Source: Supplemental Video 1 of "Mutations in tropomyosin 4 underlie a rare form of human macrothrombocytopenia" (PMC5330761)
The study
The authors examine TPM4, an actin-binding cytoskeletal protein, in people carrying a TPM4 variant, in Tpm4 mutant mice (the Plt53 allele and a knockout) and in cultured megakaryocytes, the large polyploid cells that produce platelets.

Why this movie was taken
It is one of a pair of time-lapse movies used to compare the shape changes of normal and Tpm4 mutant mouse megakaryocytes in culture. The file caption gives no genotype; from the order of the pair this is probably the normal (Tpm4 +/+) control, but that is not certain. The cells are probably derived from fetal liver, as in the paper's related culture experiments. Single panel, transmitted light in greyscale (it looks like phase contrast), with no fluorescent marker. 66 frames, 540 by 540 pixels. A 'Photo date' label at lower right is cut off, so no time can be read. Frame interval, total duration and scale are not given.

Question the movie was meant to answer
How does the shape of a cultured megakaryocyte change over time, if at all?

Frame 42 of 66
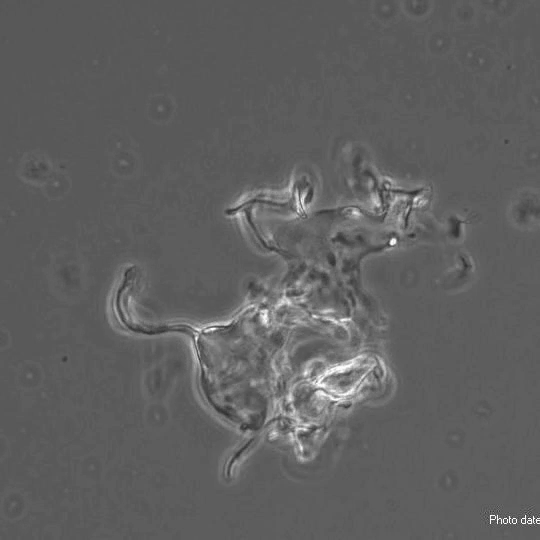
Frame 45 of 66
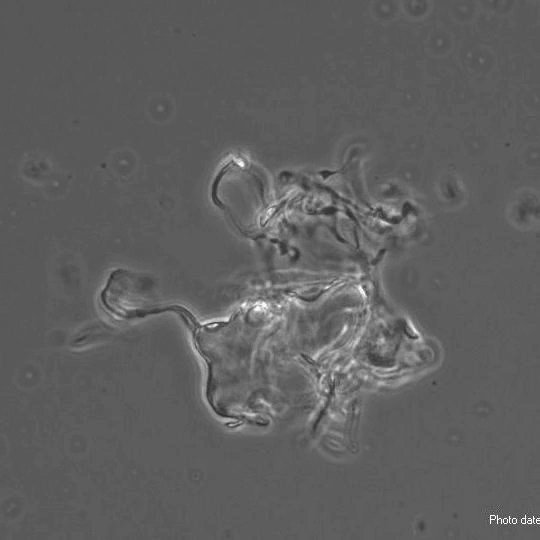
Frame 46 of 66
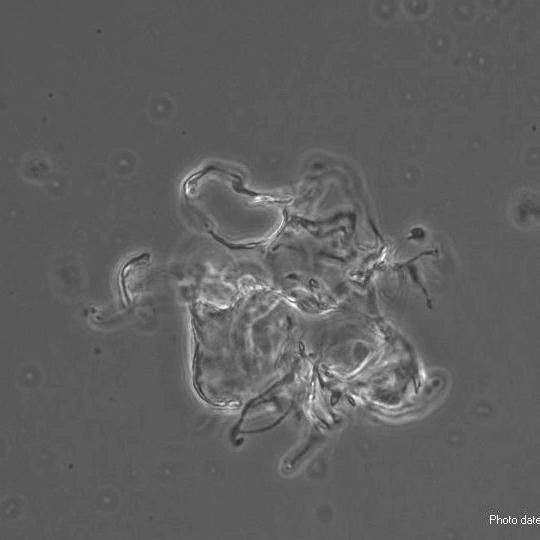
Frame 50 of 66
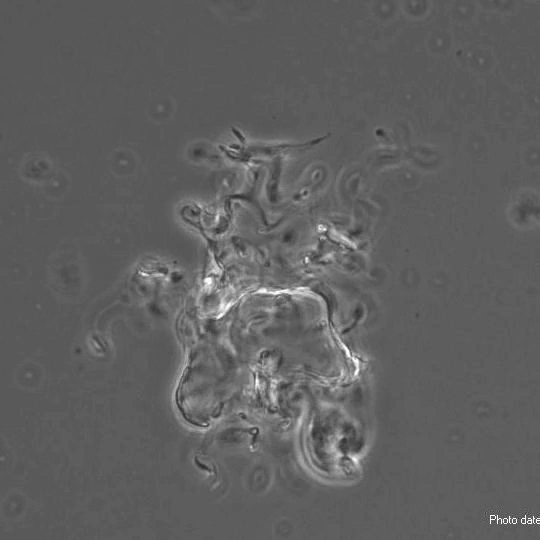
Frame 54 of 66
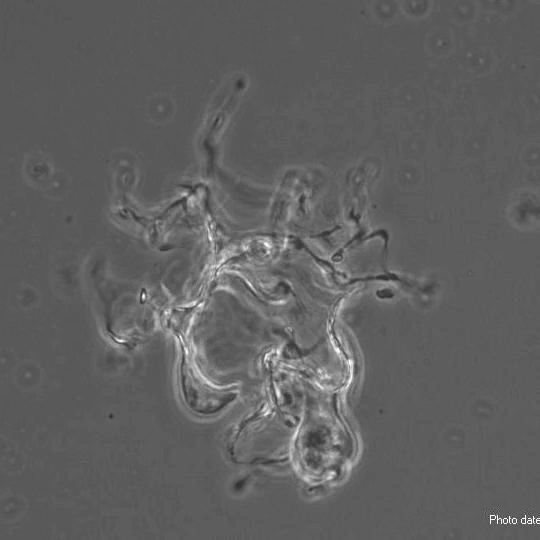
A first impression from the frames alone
Strands may form by thinning and opening of sheets, not only by elongating shafts. The frames show a thin sheet with thicker borders at 42-43, bent forked strands in its place by 50, smooth pale panels bounded by bright curved rims at 49-54, and separate cords and knob-tipped strands by 56-57. Elongating shafts rarely gain steady reach. Inference: part of the network may arise as cytoplasm and membrane drain from panels into their rims, perhaps with holes opening between them, so that rims become proplatelet-like strands. The standard account emphasises pseudopods drawn out by sliding microtubules. Phase contrast cannot tell a very thin sheet from a real hole.

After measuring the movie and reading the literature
Broad cell flaps give way to strands
In one filmed platelet-making cell, broad flaps with thick edges come before a network of threads, but no flap was seen to open into a hole (0 events), and the one flap that could be followed into a thread later fanned out again.

The decisive tests cannot be run here: there is no membrane or tubulin label, and strands change too much between frames to follow (cell-box correlation 0.22-0.56 at frames 42-57). What follows concerns one cell.

A megakaryocyte must turn a round body into long beaded threads, the proplatelets. The reader proposed that some threads are left-over rims of sheets that thin and open, and not only shafts pushed outwards.

The order of shapes is real. A flat, strong-edged outgrowth stands above the body at 42-43, bright-rimmed panels occupy the body at 49-55, and knobbed threads dominate from 57. No opening was seen: 0 events.

Whether the panels empty is undecided. Their texture (SD 6.7-15.9) is at or above that of sure cytoplasm (5.5-10.9), which argues against holes, but clear loops give 4.2-8.1 and a known gap filled with halo gives up to 13.0, so the measure does not separate them. By eye one panel at 54-55 still has a netted interior.

Of three rim-bounded clear areas examined, one could be traced. The loop at 44-47 continues by eye a bent strand that stood free at 40-43, so it did not open in a sheet. The eyelet at 46 and loop at 54 have no visible origin.

One flap could be followed into a strand, outside the cited frames. It is broad at 34-38, a single hooked strand at 39-43, and a spoon with a thin veil at 44-48. That reversal speaks against lasting conversion and fits a ribbon turning or folding.

The reader's remark on reach partly holds: sampled reach is flat at 185, 186 and 182 px at frames 41, 46 and 51, though it grows over the whole movie, from 54 to a highest 256 px.

My explanation, at about 60%, is the known one: broad pseudopods narrow, bend and branch while tips extend. The nearest paper opened, PMC7589885, states that broad pseudopodia narrow and elongate into proplatelets; PMC6678703 gives the same order. What would be new is hole opening, which I did not find in print and this movie does not show. It stays possible at about 13%: the source paper's own fixed normal cell at the start of proplatelet formation has a round edge gap bounded by a thin bridge, although touching processes could look the same.

The paper uses the movie for branching only, in the passages found. The companion movie forms no network and cannot test the idea. A labelled sheet seen to perforate, with its rim persisting as a beaded thread, would revive it.

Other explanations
These overlap and do not sum to 100%.
1) Holes open or panels drain into rims, as a substantial contributor: about 15%. FOR: thick-rimmed flaps with thin veils (f34-36, 45); eyelet f46, fork f49, loop f54; panel texture cannot exclude thinning; flat reach at f41-51; a fixed WT cell in Supplemental Fig. 6B has a round edge gap with a thin TPM4- and actin-positive bridge. AGAINST: 0 openings seen; the eyelet at 46 is a textured fan at 47 (SD 19.2); the 1 traced loop came from a strand; touching processes or an outside object could leave the gap in the fixed cell.
2) Flap turning edge-on or leaving focus: about 55% for the one left flap. FOR: flap -> strand -> spoon. AGAINST: a real reversible narrowing looks the same; late strands are many, knobbed and point in many directions.
3) Tip extension from preformed shafts as the whole account: about 10%. FOR: reach grows overall; a thin stalk with a knob appears at 46-47. AGAINST: broad flaps come first; reach flat at f41-51.
4) Damage or cell death: about 5%. FOR: ragged body. AGAINST: branched knobbed network resembles the WT picture in Fig. 8E.

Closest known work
Nearest: PMC7589885 (opened; PAK1, 2020): microtubule sliding makes initial broad pseudopodia that further narrow and elongate to become proplatelets, with actin-dependent branching. Same: broad-to-thin conversion. Left over as new: only hole opening or panel draining, which this movie does not show. 
PMC6678703 (opened): thick pseudopods, sliding elongation, bending and branching convert the whole cytoplasm. Same sequence. 
PMC6194603 (opened): with TBSA a growing proplatelet network fuses into giant lamellipodia; reverse conversion, under drug. 
PMC6211653 (opened): large protrusions in vivo by membrane fusion; different mechanism. 
PMC4397066 (opened) no match for the words searched; PMC6406210 (opened) no sheet route in the passages returned. 
PMC10572188 (search result only): budding; different. 
Italiano 1999 and two reviews tried by id could not be opened; that they describe pseudopod thinning is memory, a lead only.

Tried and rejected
Rejected: loop at 44-47 as a perforation (traced by eye to a bent strand). Inconclusive: panel texture as a test for holes, because clear loops (4.2-8.1) and halo-filled gaps (up to 13.0) overlap the panels (6.7-15.9). Inconclusive: texture boxes on the left flap (SD 2.0-17.4, no consistent trend from flap to strand). Unreliable: thin-process fraction; it rises 0.055 (f31) to 0.143 (f66) in the main movie but gives 0.211 at f1 and 0.086 at f56 in Video 2, where no strand network is seen, so it is not used as evidence. Unusable: automatic hole counts, which mark smooth cytoplasm as holes (body at f34, 2083 px); mean grey level, shifted by halo in known gaps (-4 to +8). Not possible: strand tracking (correlations 0.22-0.56). Searches for perforated or fenestrated sheets found nothing; the index is small, so this is weak evidence.

